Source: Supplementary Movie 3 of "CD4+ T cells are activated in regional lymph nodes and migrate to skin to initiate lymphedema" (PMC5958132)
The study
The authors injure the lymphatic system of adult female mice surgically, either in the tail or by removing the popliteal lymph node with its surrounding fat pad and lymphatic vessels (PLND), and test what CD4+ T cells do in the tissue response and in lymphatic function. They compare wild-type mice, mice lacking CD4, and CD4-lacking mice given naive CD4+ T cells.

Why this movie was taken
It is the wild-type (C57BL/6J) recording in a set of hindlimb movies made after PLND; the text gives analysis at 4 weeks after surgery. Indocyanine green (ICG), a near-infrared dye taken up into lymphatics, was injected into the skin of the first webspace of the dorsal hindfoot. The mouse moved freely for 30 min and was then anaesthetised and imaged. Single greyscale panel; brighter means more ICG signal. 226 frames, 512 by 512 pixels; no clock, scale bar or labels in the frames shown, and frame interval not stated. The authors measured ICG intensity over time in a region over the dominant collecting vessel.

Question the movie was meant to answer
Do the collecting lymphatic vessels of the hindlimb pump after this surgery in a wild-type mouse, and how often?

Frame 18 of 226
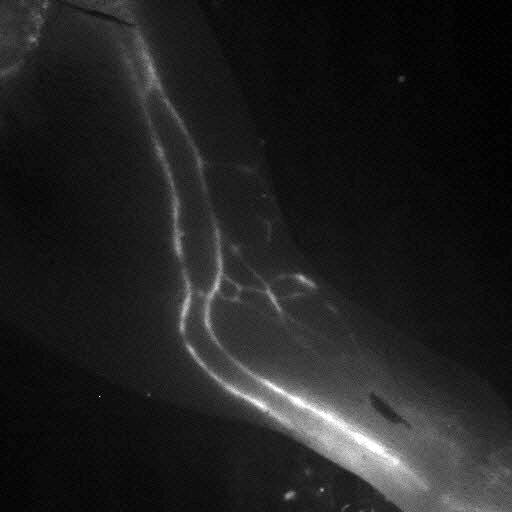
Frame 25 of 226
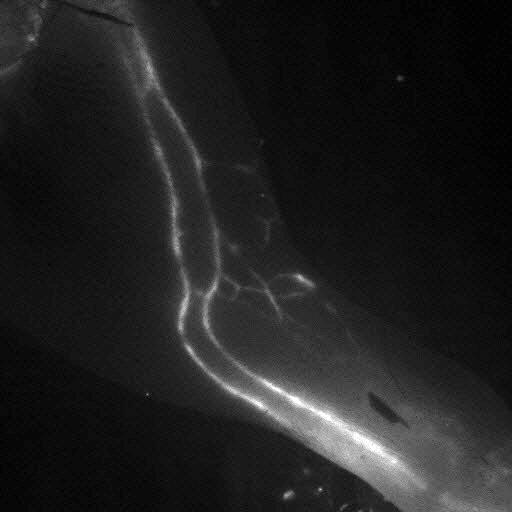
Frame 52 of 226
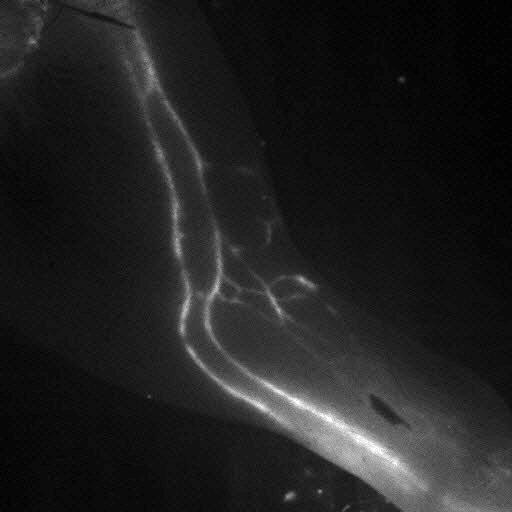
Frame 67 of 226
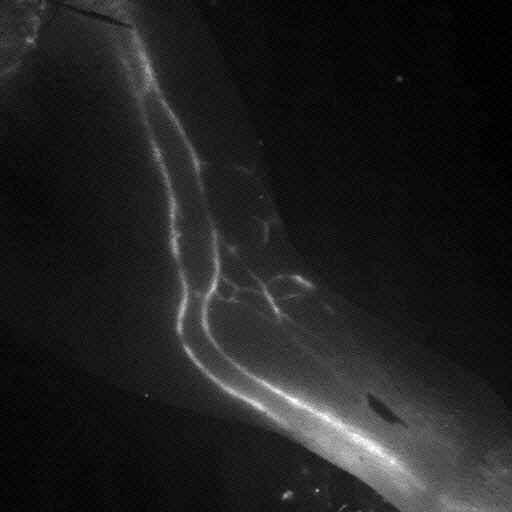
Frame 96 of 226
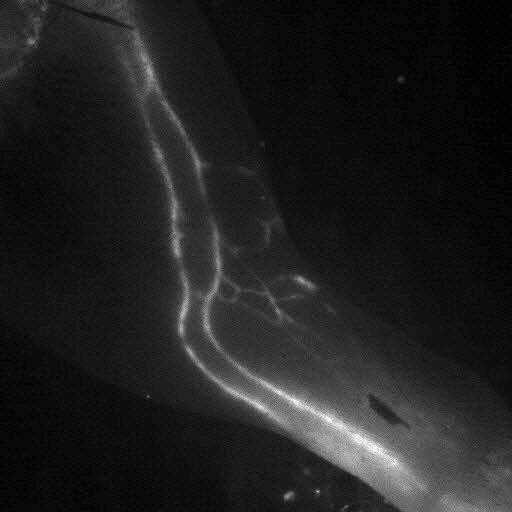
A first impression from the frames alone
Visible pumping is confined to a small tributary network, while the two large collectors it drains beside show no beat of their own. Frame-by-frame notes record about 19 brief losses of ICG in the oblique branch (a sixth to a half of its signal). Most came with dimming of the inner collector at the loop. The outer collector and the inner collector below the loop stayed steady. The sheets agree: the branch and its links vary (compare frames 13, 18, 25, 96, 97) while both collectors look constant. Collectors are normally regarded as the pumps, so a side network acting as the only visible pacemaker is unexpected. Inference: the main collectors may be distended, inhibited or fibrosed after PLND, while thinner collaterals keep phasic contractility. Small-amplitude beats in a bright, full collector could be hidden.

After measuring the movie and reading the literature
Small side lymphatic pumps into a silent collector
In one injured mouse leg, a thin side network of lymph vessels beats while the two large vessels beside it show no beat of their own, and each of its 20 beats is followed by a dark patch moving up the large vessel it drains into.

What cannot be tested comes first. There is no sham limb and no second wild-type movie, and vessel diameter is below the blur, so neither the cause of the collectors' silence nor very small beats can be settled. Everything below is one limb of one animal.

Collecting lymphatics are normally the pumps, and thin side vessels feed them. Here the roles look reversed. The oblique branch lost 17-56% of its dye signal in 20 irregular beats, and the lower link of the loop dipped 31 times. The inner collector dimmed in the same frames at the loop (r 0.83). Below the loop and along the outer collector no dip rose above noise, with a limit of about 3-6%. The first reader's observation stands.

Kymographs add something still frames could not show. Dark slugs start at the loop junction and move proximally up the inner collector. A travelling dark track followed 20 of 20 beats just downstream of the junction, but only 2, 1, 1 and 0 of 20 in four control segments, which is chance. The beat-40 slug crossed the whole upper vessel over 12 frames while the branch was silent. Speeds fell from at least 36 to about 4-7 px per frame. A contraction wave travels at about 10 mm/s and should cross within a frame. I therefore read the slugs as dye-poor lymph, ejected by the side network and carried by a collector that flows without a resolvable beat.

Several results go against this or weaken it. The dye deficit faded along the path. A fit in the wrong direction scored two thirds as deep as the right one, the last six beats barely passed threshold, and some beats could not be timed. A local contraction at the junction may contribute.

The three other movies show strong collector cycling, and in the AT animal the side mesh is flat, so the pattern repeats in 0 of 3, all of other genotype or treatment. The first reader's cause is untested. The paper's sections show thick-walled, narrowed collectors in the wild-type group, which suits remodelling but not distension. Inhibition of collectors by flow is also known.

The paper counts contractions in one region over the dominant vessel and reports none of this; its wild-type traces match no location here. The nearest study of the same operation found collectors contracting at baseline rate by 20-27 days. What is left as new is a beating tributary that marks flow in a silent collector. Fast diameter imaging in sham and operated limbs would decide it.

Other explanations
1. Contraction wave running up the inner collector from the junction. For: 20-40% junction drop, brightening ahead, some early and late tracks too fast to time. Against: conduction is about 10 mm/s (PMC12148206), one frame at the inferred 2.65 s interval; the beat-40 slug takes 12 frames and later ones slow. About 12%.
2. Local contraction of the junction segment helping form the slug. Not excluded, about 30%.
3. Small collector beats hidden by fullness, glow or slow sampling. For: blur, early saturation up to 321 px. Against: 3-6% limit against 10-23% swings in the other movies. About 40%.
4. Collector inhibited by flow rather than by injury. Known effect, not testable here; slowing flow brought no beats back, which speaks mildly against it.
5. Ordinary wild-type anatomy unrelated to PLND. Cannot be excluded without a sham.
6. Motion, light or compression artefact. <2%: four control segments are at chance.

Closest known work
Nearest: PMC4149501 (opened, passages), same operation with NIR imaging. Same: collaterals branch from popliteal collectors after node removal. Differs: collectors had baseline contraction frequency by 20-27 days; no tributary-only beating or slugs in what I read.
PMC12148206 (opened, passages): imposed flow reduces collector contractions; waves about 10 mm/s. Ex vivo rat, no tributary.
PMC3744037 (opened, passages): two parallel rat tail collectors differ in frequency and velocity, and the dominant one slows after dye arrival. Neither is silent or fed by a beating branch.
PMC4742072 (opened, passages): model of junction pumping; says some vessels rely on passive transport.
PMC5935665 (opened, passages): hindlimb anatomy and rerouting; no contraction findings in what I read.
PMC6639358, PMC8123113, PMC4785392: search hits, not opened.
Left as new: a beating tributary marking flow in a collector with no resolvable beat, in one limb.

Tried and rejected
Frame-by-frame bolus chaining merged neighbouring slugs; speeds not used. Deficit conservation failed. First trace-matching run returned nothing; the rerun found no match. An earlier statement that the beat-113 slug could be followed to frame 140 is withdrawn. Direction-reversed fit discriminates weakly. No scale bar and no stated frame interval, so no mm/s. A lateral sway of about 37 frames does not match the irregular beats. Eight searches found no report of tributary-only pumping into a silent collector.

